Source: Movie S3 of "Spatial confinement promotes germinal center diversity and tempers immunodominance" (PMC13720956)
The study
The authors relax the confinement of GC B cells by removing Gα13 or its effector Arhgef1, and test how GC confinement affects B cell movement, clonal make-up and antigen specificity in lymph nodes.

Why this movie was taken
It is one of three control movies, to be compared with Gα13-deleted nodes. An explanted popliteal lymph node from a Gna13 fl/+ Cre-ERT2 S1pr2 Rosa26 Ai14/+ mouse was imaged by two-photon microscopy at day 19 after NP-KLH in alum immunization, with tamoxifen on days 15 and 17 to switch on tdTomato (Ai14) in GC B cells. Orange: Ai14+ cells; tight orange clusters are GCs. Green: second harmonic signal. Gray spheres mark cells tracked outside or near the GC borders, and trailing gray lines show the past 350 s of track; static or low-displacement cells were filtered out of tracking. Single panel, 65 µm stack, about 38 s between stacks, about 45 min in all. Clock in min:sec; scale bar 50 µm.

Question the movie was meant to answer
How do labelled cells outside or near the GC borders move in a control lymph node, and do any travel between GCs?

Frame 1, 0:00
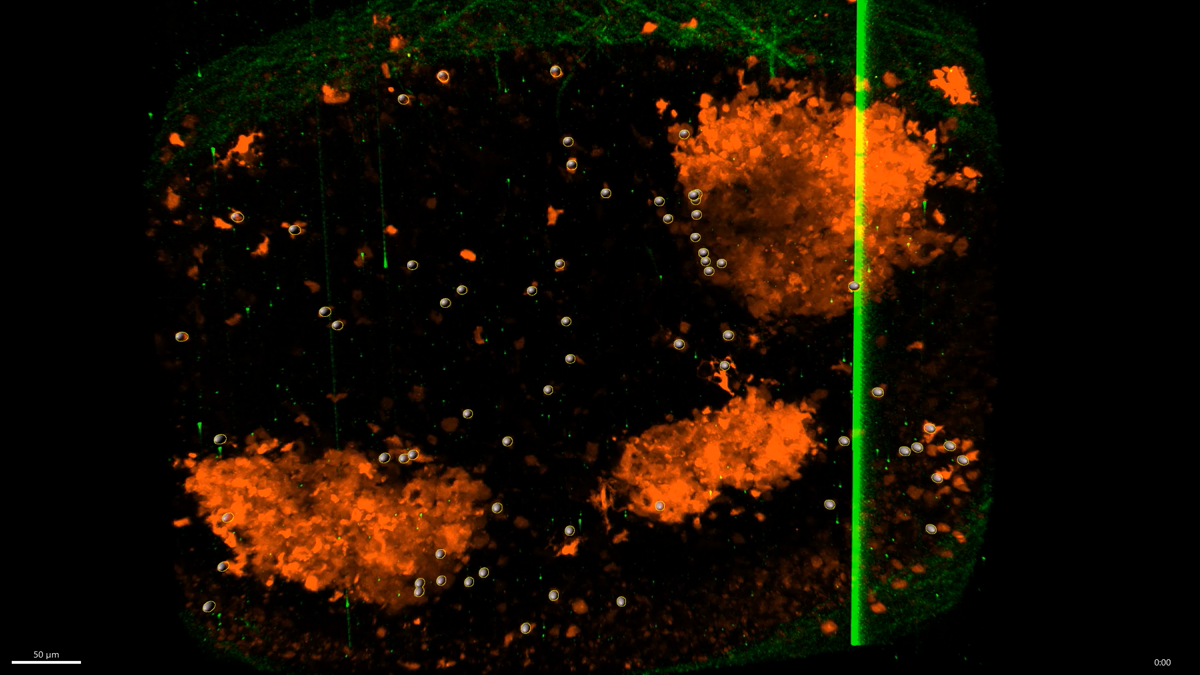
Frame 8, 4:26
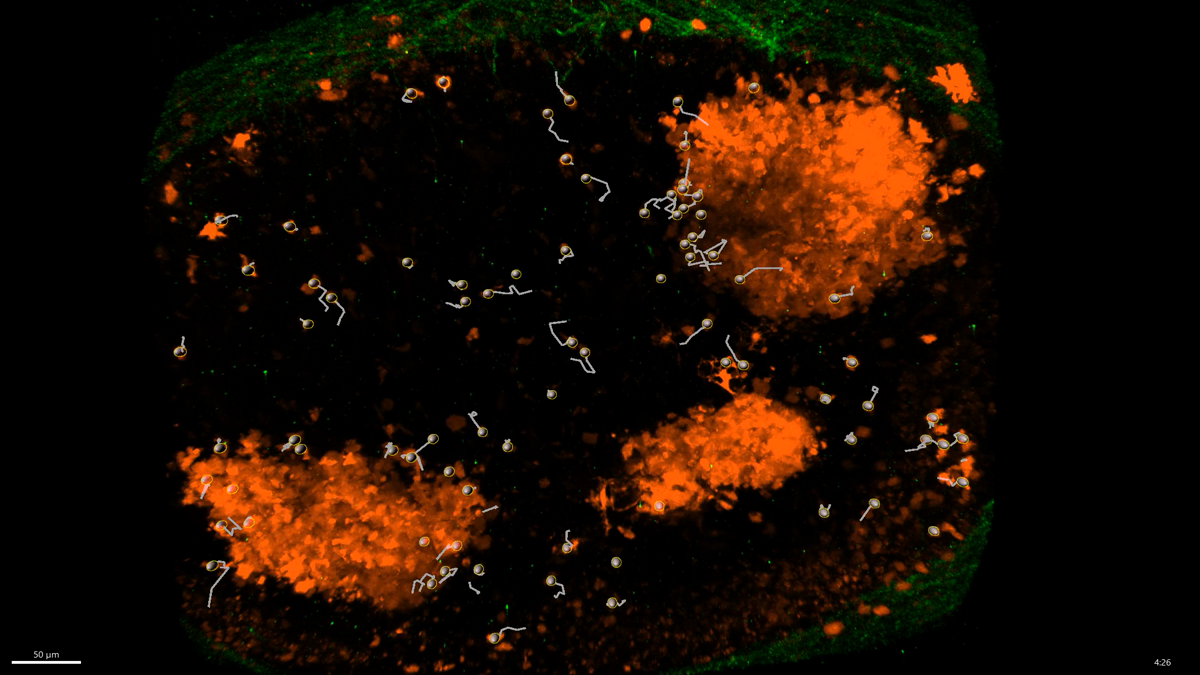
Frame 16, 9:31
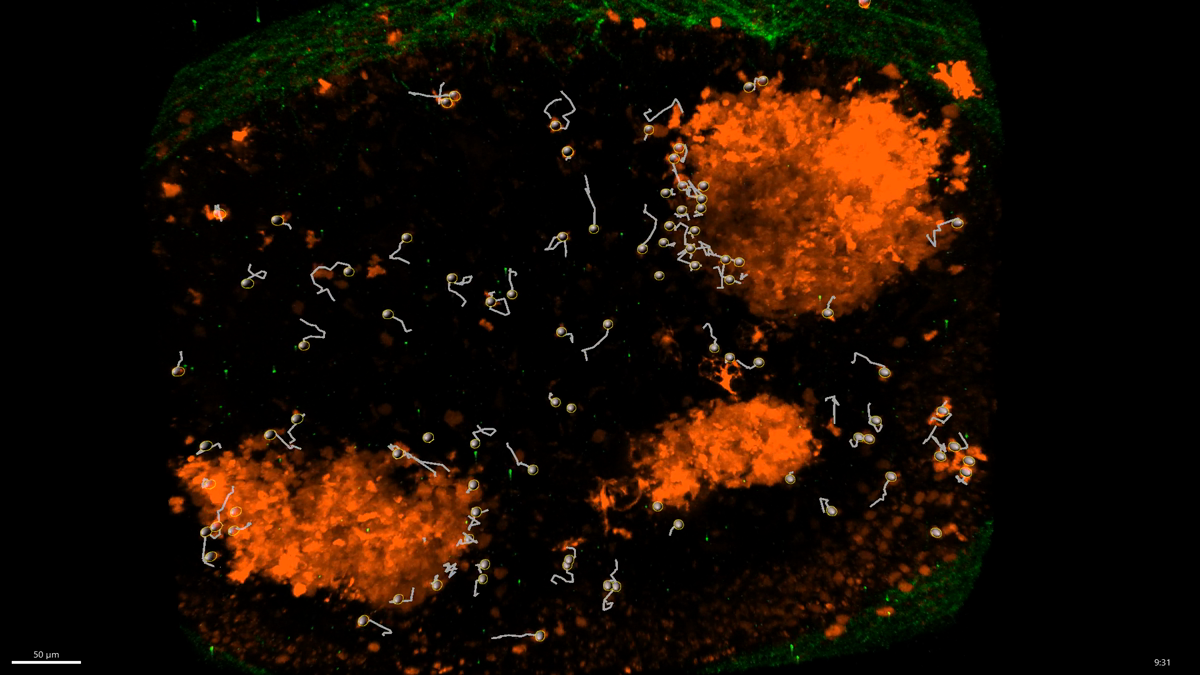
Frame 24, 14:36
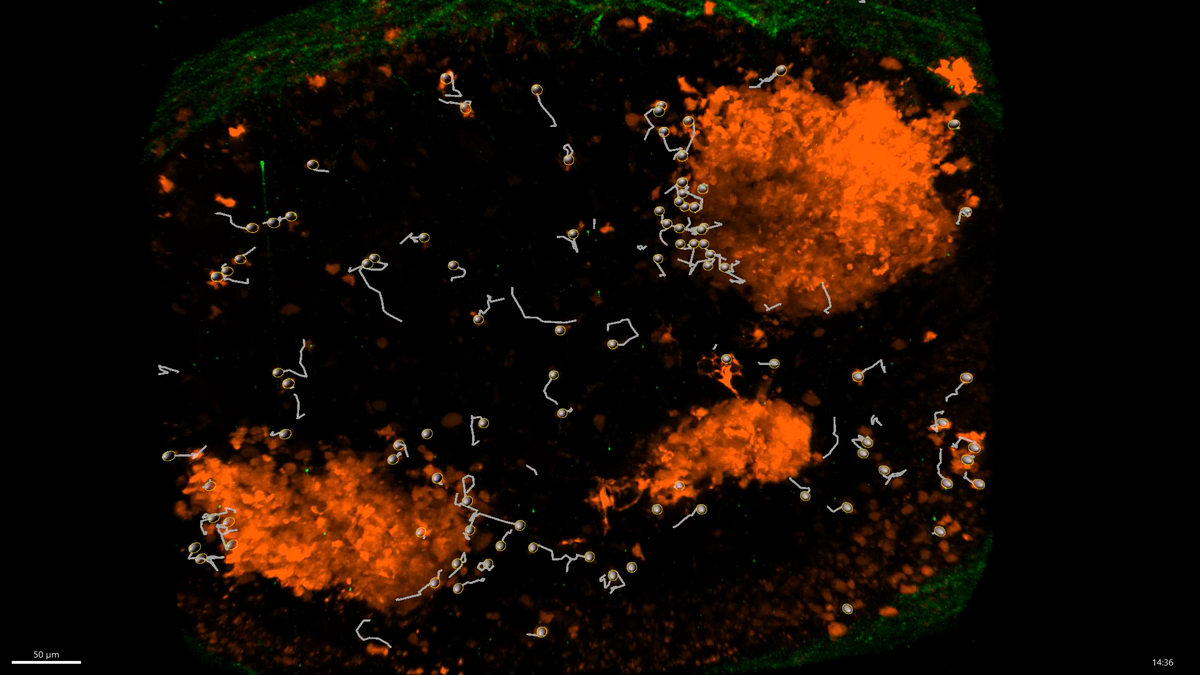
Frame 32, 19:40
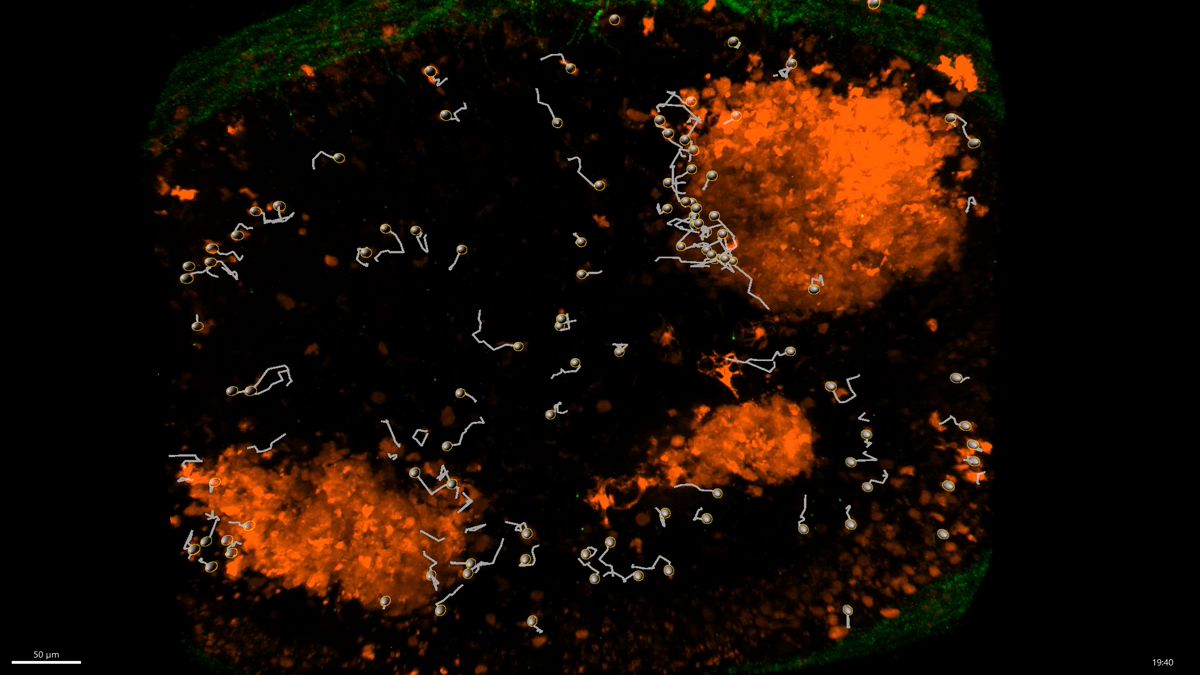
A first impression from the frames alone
A stationary labelled cell outside the GC carries a honeycomb of round voids and keeps a stalk on the GC rim. Seen: the body stays in place for 44 min. Its stalk points to and appears to touch the smaller GC, and its head is divided into several round, lymphocyte-sized voids. The voids become clearer and rounder from about frame 37, while the adjacent GC loses area. Known: tingible body macrophages (TBMs) are sessile and take up dying GC B cells. Inference: this may be a TBM-like phagocyte stationed in the follicle just outside a GC. Its voids could be phagosomes or unlabelled cells held between processes, and its tdTomato could come from engulfed GC B cells. If so, it could clear cells leaving the GC, a possible fate for would-be travellers. The background does not mention it.

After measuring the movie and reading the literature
Stationary branched cell with holes beside germinal center
In a control mouse lymph node, one bright, branched cell with several dark holes stays still for 44 minutes just outside a germinal center; its identity was not tested, but its shape suggests a resident supporting or debris-eating cell, not a travelling B cell.

What cannot be tested comes first: the movie is a two-colour projection, so cell identity, Cre activity in the cell, contact with the GC and enclosure of the voids are all open.

What is seen: just outside the smaller germinal center, one branched, tdTomato-bright body about 33-36 µm across carries several round dark voids and sends a thin stalk toward the GC rim. It moves no more than 3.6 µm in 44 minutes. After 20 frames its registered shape correlation is 0.82-0.86, against 0.41 for motile cells, though it matches its late form less well in the first frames (0.65-0.69). The clearest void was segmented in 11 of 15 sampled frames, 5.7-7.9 µm wide; most others are smaller.

Two parts of the description do not hold. The voids do not begin to open near frame 37; the clearest was round by frames 11-26, and tracking spheres hide part of the head earlier. The small GC shrinks from the first frame while the large GC grows and second harmonic signal fades, as a drifting depth window would give.

Similar cells were found by eye in 3 of 3 other day-19 Ai14 movies opened (S1, S2, S4), one measured in each; only S4 resembles the honeycomb, and S4 is also where stillness is weakest (0.51 at 20 frames). None was noticed in four frames of S17.

Inference: bright cytoplasm with mostly dark voids is the reverse of what engulfed fluorescent B cells should give, so own recombination is likelier (about 70%), with the caution that brightness depends on depth and display, and green was very slightly raised. Sessile tdTomato+ follicular macrophages, dendritic outside and vacuolated inside the GC, are already described (PMC7614509). Against this identity, their processes are highly motile and they hold B cell debris; here shape is steady and no capture was seen. Reticular stroma wrapping unlabelled cells is nearly as likely; wide rings in S1 and S3 favour it, although GC stroma is described as a fine dense mesh (PMC3828484). Nothing here supports clearance of would-be travellers.

The paper's text treats labelled cells between GCs as motile GC B cells and filters out static ones. I found no mention of this cell, but no figure or Supplementary Information could be viewed. The modest practical point is that two S3 tracks touch this static body. A z-stack stained for MerTK, CD68, podoplanin and CD35 would decide.

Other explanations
1) Reticular stromal or FDC-like cell with its own recombination, about 40%. For: shape persistence; wide arcs or rings of roughly 20 µm by eye in S1 and beside the small GC in S3, large for phagosomes; voids could be unlabelled lymphocytes between processes. Against: GC CXCL12+ reticular cells and FDCs form a dense mesh of fine processes (PMC3828484), unlike this thick-cored isolated cell; stroma of T zone and medulla, with fewer, broader processes, fits better. LN stromal S1pr2-CreERT2 activity was not found in my searches.
2) Macrophage coloured by engulfed GC B cells (the first reader's reading), about 10-15% overall (inside the 45% for macrophage). Against: bright cytoplasm and mainly dark voids. Not excluded, as label could spread through the cytoplasm after digestion.
3) B cells overlapping in projection, about 5%. Against: shared walls persist while nearby labelled cells move.
4) Autofluorescence without recombination, about 5%. Against: little green excess, but 480-525 nm under 1040 nm excitation is a weak test, and the body's G/R was slightly raised.
5) Void clearing or GC shrinkage as biology, about 10%: depth drift preferred.

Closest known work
Nearest: PMC7614509 (passages opened; its figures and videos not viewed). Same: sessile tdTomato+ (Ai14) macrophages in lymph node follicles by intravital imaging, dendritic type outside the GC, vacuolated type inside. Differs: CD169-Cre label, vacuoles shown to hold TUNEL+ debris, motile processes, vacuolated cells mainly in the GC. Left as new: only that one such-looking cell is labelled in an S1pr2-CreERT2 Ai14 node, just outside a GC, with identity unknown.
PMC3828484 (passages opened): branched CXCL12+ reticular and FDC networks; differs - fine dense mesh, other reporter.
PMC5962071 (passages opened): S1pr2-LacZ in alveolar macrophages; differs - lung.
PMC10307622 (B zone reticular cells): search result only, not opened. A paper on TBMs from LN-resident precursors taking up B cells by dendrites is recalled from memory and was not found. No report of S1pr2-CreERT2-labelled static non-B cells in lymph node was found.

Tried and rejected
First crop missed the object and was redone. Change from about frame 37: no sharp onset. GC area loss linked to the cell: rejected, GCs change in opposite directions and SHG fades. Engulfment: frames 1-29 (most) and 60-71 inspected; 0 clear captures. A dim fill of the right void near frame 24 clears by about frame 28; it may be a cell at another depth. Shape persistence with a motile control: S3 body, S3 ring (0.80 at lag 20), S1 and S2 pass; S4 does not separate clearly. The GC-edge control was unusable at long lags because overlay hid pixels. Green excess: small difference only, direction against me. Figures could not be opened.

